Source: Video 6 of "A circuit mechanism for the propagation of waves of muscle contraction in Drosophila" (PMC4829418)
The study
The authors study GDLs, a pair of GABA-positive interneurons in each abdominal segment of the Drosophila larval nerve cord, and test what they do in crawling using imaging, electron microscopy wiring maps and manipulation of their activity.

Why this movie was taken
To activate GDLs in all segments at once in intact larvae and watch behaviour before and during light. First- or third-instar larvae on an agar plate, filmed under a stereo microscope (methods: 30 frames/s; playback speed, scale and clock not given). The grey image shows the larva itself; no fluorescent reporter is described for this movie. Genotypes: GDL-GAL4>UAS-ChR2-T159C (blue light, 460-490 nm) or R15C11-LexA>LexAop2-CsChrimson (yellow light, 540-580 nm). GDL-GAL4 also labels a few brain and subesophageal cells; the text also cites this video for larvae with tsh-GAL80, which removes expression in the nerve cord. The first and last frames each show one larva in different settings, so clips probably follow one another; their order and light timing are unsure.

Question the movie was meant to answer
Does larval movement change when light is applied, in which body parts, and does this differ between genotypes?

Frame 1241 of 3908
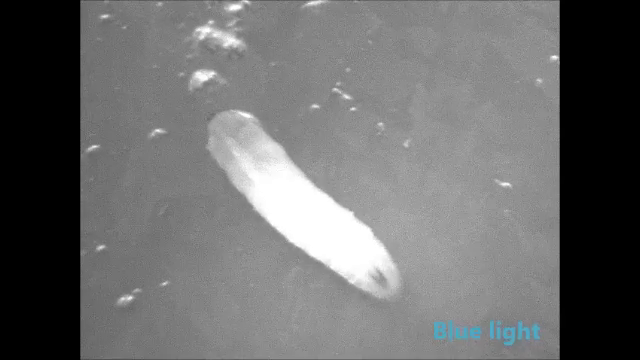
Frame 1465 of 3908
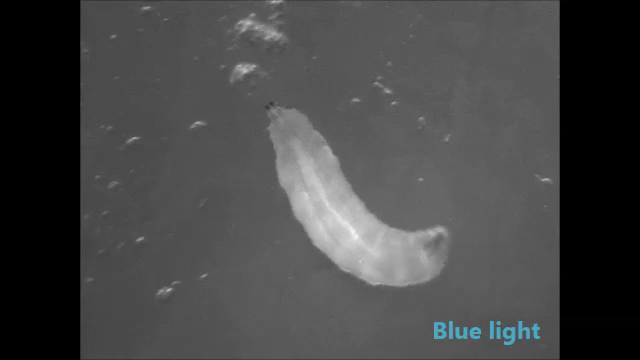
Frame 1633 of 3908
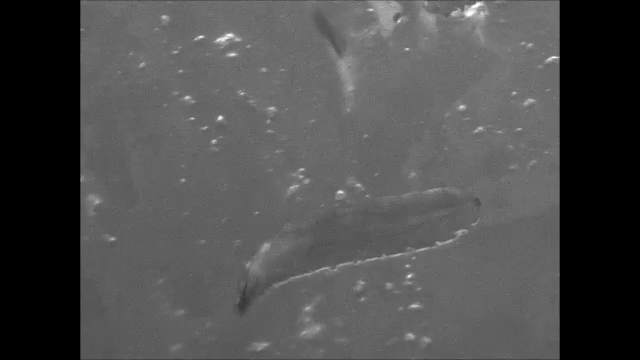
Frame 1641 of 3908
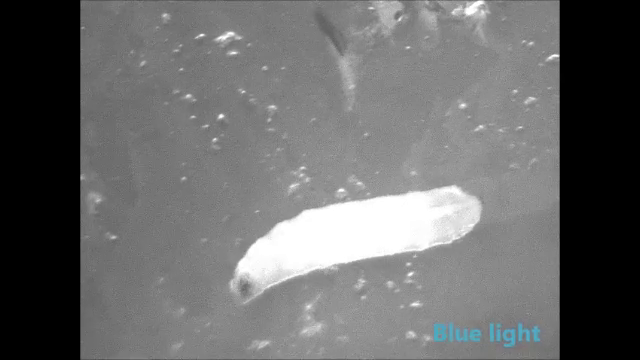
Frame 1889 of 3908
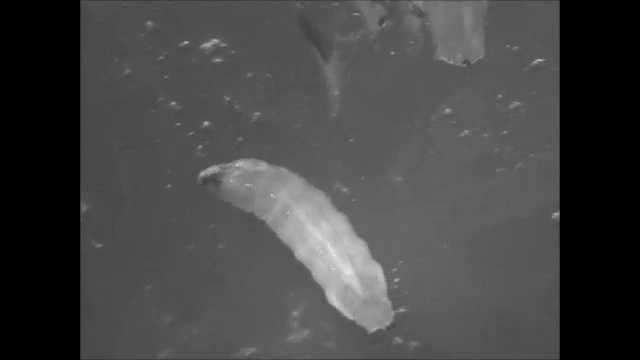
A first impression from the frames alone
Side-to-side bending spreads into the trunk and reverses more often while travel is lost. Seen: both ATR-fed larvae curl repeatedly under light. In the third instar the tail also swings, and folds crowd along the inner flank in the first instar. Reversals come roughly every 35 to 60 frames, against about every 100 in the ATR-minus larva, whose posterior trunk stays straighter. Established (cited in the notes): thoracic and abdominal networks suffice for pauses and turns. Inference: GDL activation may spare left-right commands while blocking front-back propagation, or it may release abdominal bending that is normally suppressed during crawling, which would go beyond sparing. Age and individual variation are not excluded.

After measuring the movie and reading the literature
Blocked fly larva bends rhythmically in blue light
When blue light activated the crawl-blocking GDL neurons, one newly hatched fly larva stayed in place, shortened and swung its trunk left and right about every two seconds; whether the neurons, the blue light or its young age caused this bending was not tested.

The key control is missing: the movie has no first-instar larva without retinal, so the cause of the strongest effect here cannot be settled. In the third instar, the claimed spread of bending into the trunk came out against the first reader.

GDL neurons are inhibitory cells whose forced activity stops the muscle wave that drives crawling. The source paper says light on GDLs paralysed the abdomen while the thorax still moved. The first reader claimed that bending spreads into the trunk and reverses more often while travel is lost.

Loss of travel is confirmed. The first instar moved 0.04-0.05 body lengths per 100 frames in light and 0.40-0.52 in the dark; the two third-instar clips moved 0.01-0.04, against 0.22 and 0.62 in the two controls measured.

In the one first-instar larva, bending rose in both light pulses: 9 reversals in 329 light frames against 1 in 399 dark frames. A lower threshold raises the dark count to 6. The first pulse has a regular 56-frame cycle; the second is looser. Curvature covers much of the trunk, with one sign and little delay. A limp trunk dragged by the thorax should tend to curve the other way, so active trunk bending is likely but not shown, and counts for the rear half depend on the method. The larva also shortened by about 11% in both pulses, mainly at its front end.

In the third instar, whole-body bends reversed every 48 frames against 93 without retinal, within chance. Mid-body bending was no larger than in that control, and the GAL80 larva also folded deeply. The tail half did swing more, which the published 'immobilized' circles leave out.

The likeliest reading is that blue-light turning survives while crawling is blocked. Wild-type control larvae turn in blue light, and the Chrimson larva in yellow light bent little, though its block may be weaker. Expression images confirm the channel in GDLs at both ages, but show no behaviour. The nearest earlier work found a lateral rhythm separate from crawling, slower and limited to the anterior body. What remains new is one larva showing a faster rhythm further back under an imposed block. Release of hidden abdominal bending is not excluded but gains no support from the third-instar or Chrimson clips.

Videos 3 and 7 cannot test this. The deciding experiment is first instars with and without retinal in blue light, scored by segment, with left-right muscle imaging.

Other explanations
(a) GDL activation releases abdominal bending held down during crawling (about 12%). For: same-sign, near-zero-lag trunk curvature; a trunk dragged against friction should bend the other way (inference, untested). Against: third-instar trunk bending no larger than ATR-; Chrimson larva does not do it.
(b) Age: first instars may bend fast and far back in blue light without GDL activation (about 15%, overlaps the best account). For: rhythm only in the first instar. Cannot be tested here.
(c) Brain/SEZ or terminal cells in the driver (under 5%). Against: the GAL80 larva, which keeps those cells, travels 0.62 body lengths per 100 frames with one deep turn.
(d) Passive trunk with loosened tail: plausible for the third-instar tail swing, where rear curvature stays within 33 deg; less so for the first instar, but not excluded, as rear-half counts depend on method.
(e) Artefact: unlikely for the first instar; bends are plain by eye and whole-body counts agree between two methods at 20-30 deg.

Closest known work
Nearest: PMC5117870 (opened, passages): continuous lateral oscillation of the anterior body, about 0.3 Hz, decoupled from peristalsis and continuing in stops. Same: side-to-side rhythm without crawling. New here: it appears under an imposed crawl block, in one first instar, faster and further back along the body.
PMC4829418 (source, opened): same movie; loss of travel with spared thorax; no trunk bending or rhythm.
PMC4446794 (opened, passages): turn output starts in thorax and spreads to adjacent abdomen; the opposite dissociation (turns lost, crawls kept).
PMC3156121 (opened, passages): head sweep and peristalsis as two programs; bends at T3-A3; no block.
PMC5869015 (opened, passages): DnB activation gives C-bends without rolling; a driver including A27j (GDL is A27j2) did not significantly raise rolling; its bending not seen in the passages read.
PMC6636753 (opened, passages): mechanical model predicts lateral oscillation modes.
PMC2711092 (search opening only): light raises pausing and head swinging.

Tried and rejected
Rejected: third-instar trunk bending exceeding ATR-; fold crowding as a separate light effect (also present in a dark period); tail swing as light-dependent in the first instar. A first midline method (geodesic) failed in curled frames and ATR- clips; replaced. Not tracked: ATR- frames after 1000, dark third-instar frames, and the Chrimson larva (by eye only). Playback from Fig 7A times was inconsistent between panels, so Hz values are conditional. The earlier version of this report left travel unmeasured; now measured. It also said six body eighths; the correct number at 9-15 deg is five. A check was a failed script.

